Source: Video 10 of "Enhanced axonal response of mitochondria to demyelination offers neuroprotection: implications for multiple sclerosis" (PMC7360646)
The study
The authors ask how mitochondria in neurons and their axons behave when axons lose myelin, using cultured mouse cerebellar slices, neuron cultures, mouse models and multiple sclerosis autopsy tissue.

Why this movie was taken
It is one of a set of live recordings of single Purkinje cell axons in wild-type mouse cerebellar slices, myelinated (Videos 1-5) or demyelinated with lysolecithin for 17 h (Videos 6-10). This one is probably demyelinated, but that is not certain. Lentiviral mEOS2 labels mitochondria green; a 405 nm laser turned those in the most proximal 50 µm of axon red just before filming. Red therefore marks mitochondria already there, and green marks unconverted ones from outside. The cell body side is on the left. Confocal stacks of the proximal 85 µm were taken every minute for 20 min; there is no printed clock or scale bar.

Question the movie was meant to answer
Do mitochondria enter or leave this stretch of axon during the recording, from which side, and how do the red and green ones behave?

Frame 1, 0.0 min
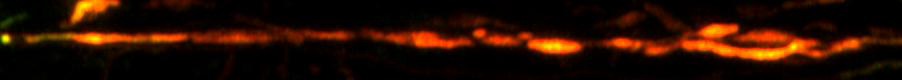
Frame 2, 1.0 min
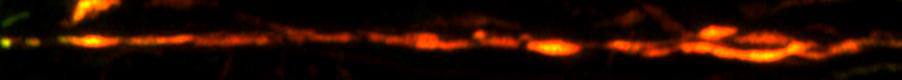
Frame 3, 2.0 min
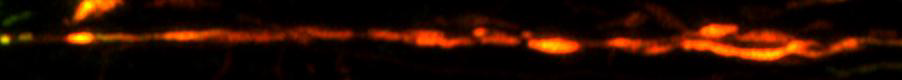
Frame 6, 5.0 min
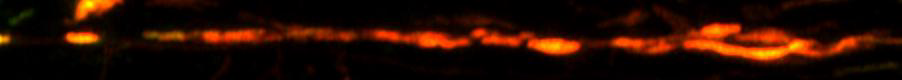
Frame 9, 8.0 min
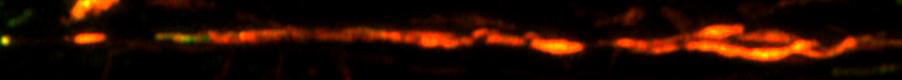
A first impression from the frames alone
The newcomer can be seen squeezing past the docked first resident on one flank. The notes link the 4 min strand at the soma-side edge to the 6 min body mainly through a rise in unconverted signal at the first resident. The close-up adds spatial evidence. At 5 min a thin unconverted fringe lies along one flank and the outer end of the resident, and it is absent at 4 min. At 6 min the resident's flank is clean and the unconverted body stands beyond it, slightly toward the same side. This fits a separate mitochondrion passing on a parallel track without visible fusion. It strengthens the case for entry from the soma side. The fringe is near the resolution and compression limits.

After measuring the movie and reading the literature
A new mitochondrion slips past a parked one
In one event in one live mouse nerve fibre, a mitochondrion probably arriving from the cell-body side overlaps a parked mitochondrion along one side for about a minute and lies beyond it a minute later, with no visible mixing of their fluorescent contents, which is what most mitochondrial encounters in neurons are already known to do.

First the limits: this is one event, the side-by-side overlap is seen in one frame, and frames are a minute apart. Raw stacks, depth and faster frames were not available, so the path between 4 and 6 min, and any very brief fusion, are untested.

Is a newly arriving (green) mitochondrion really lying beside the first parked (red) one at 5 min? Yes. Over 18 frames the parked mitochondrion's green content jumps only at 5 min (green/red 0.474 against 0.361±0.017), its green centre shifts to the lower side, and the lower flank and outer end turn greener while the upper flank does not (z 4.7 to 7.8). Subtracting its usual appearance leaves one green body of 12,421 units, close to the isolated body of 10,385 units beyond it a minute later. As a control I pasted that isolated body into 12 other frames: the method found it in 12 of 12 and told lower flank, axis and upper flank apart; the real frame fits the lower flank. Other mitochondria show no unusual channel shift.

Full fusion is not supported. The emerging body gains no red, to a limit of about 1-2% of the resident's red. The resident's green is slightly high at 6 min (+1.3 SD, a patch at its soma end) and normal at 7 min.

Entry from the soma side is likely, not proved. Soma-edge green falls by about the right amount between 4 and 5 min, but other objects come and go there, and another measure of the 4 min strand gives too little green. Parallel tracks and squeezing are inference.

Similar overlaps appear in 2 of 5 other movies: three episodes and one long-stay neighbour in MOESM7, one episode in MOESM10, at most three of them completed. MOESM9 resolved none; MOESM3 and MOESM6 could not be scored.

The paper says green mitochondria keep moving and sometimes co-localise with stationary ones, 'presumably fused'; it does not separate passing from fusing. Here one overlap was transit, a modest caution. This movie's kymograph matches Fig. 1d v, a myelinated axon, by eye, so the event should not be tied to demyelination. Figs 2, 6 and 7 do not address it.

The behaviour is known: in cultured cortical neurons only one contact in 14 ends in fusion, and in fly axons crossings of stationary mitochondria are treated as routine. A small forward shift of the resident is only a lead.

Verdict: the observation holds, the interpretation holds as passing without visible mixing, and the finding is ordinary.

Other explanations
1) Compression, colour subsampling or misregistration, about 3%: against it, 17 other frames, distal shift and recovered positive controls. 2) A green mitochondrion from the faint fibre joining from below at x about 105, about 7%: the residual runs back along the flank to x about 78 and no green was seen on that fibre, but the one-minute gap leaves it open. 3) Full fusion then fission, under 2%: would leave mixed colours; neither partner changes beyond noise. 4) Kiss-and-run with exchange below about 1-2% of the resident's red, about 5%: cannot be tested at this sampling. 5) Crossing above or below in depth: compatible with passing, changes only the word 'flank'. 6) The 4 min strand and 6 min body are different mitochondria, about 15%: the pass at 5-6 min stands, the soma-side origin weakens.

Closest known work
Nearest: PMC4798454 (opened), meeting abstract: in cultured cortical neurons only one in every 14 contacts between mitochondria results in fusion, so contact without fusion is the rule; no image of a side-by-side pass. PMC4705540 (opened): fly larval axons; moving mitochondria pass, or fuse with, stationary ones; Methods exclude 'transient intensity fluctuation due to crossing of moving mitochondria' and the model has them 'simply pass by'; different species and label. PMC8216566 (opened): model with a set probability of transient fusion at each passage. PMC3368829 (opened): mitoKaede motor neurons, colours mixed by 18 h; opposite emphasis. PMC13131547 (opened): simulated collisions and jamming. Left as new: only a two-colour example in a mouse Purkinje axon, relevant to the source paper's 'presumably fused'.

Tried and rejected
Retained green in the resident or added red in the newcomer: none beyond noise. Channel shift and drift: not the cause. Forward nudge of the resident: not claimed, it wanders as much at other times. Using green bookkeeping to prove the 4 min strand is the same object: rejected as proof, the two measures disagree and other objects come and go at the edge. Counting fusions versus passes across movies: unreliable at 1 min sampling.

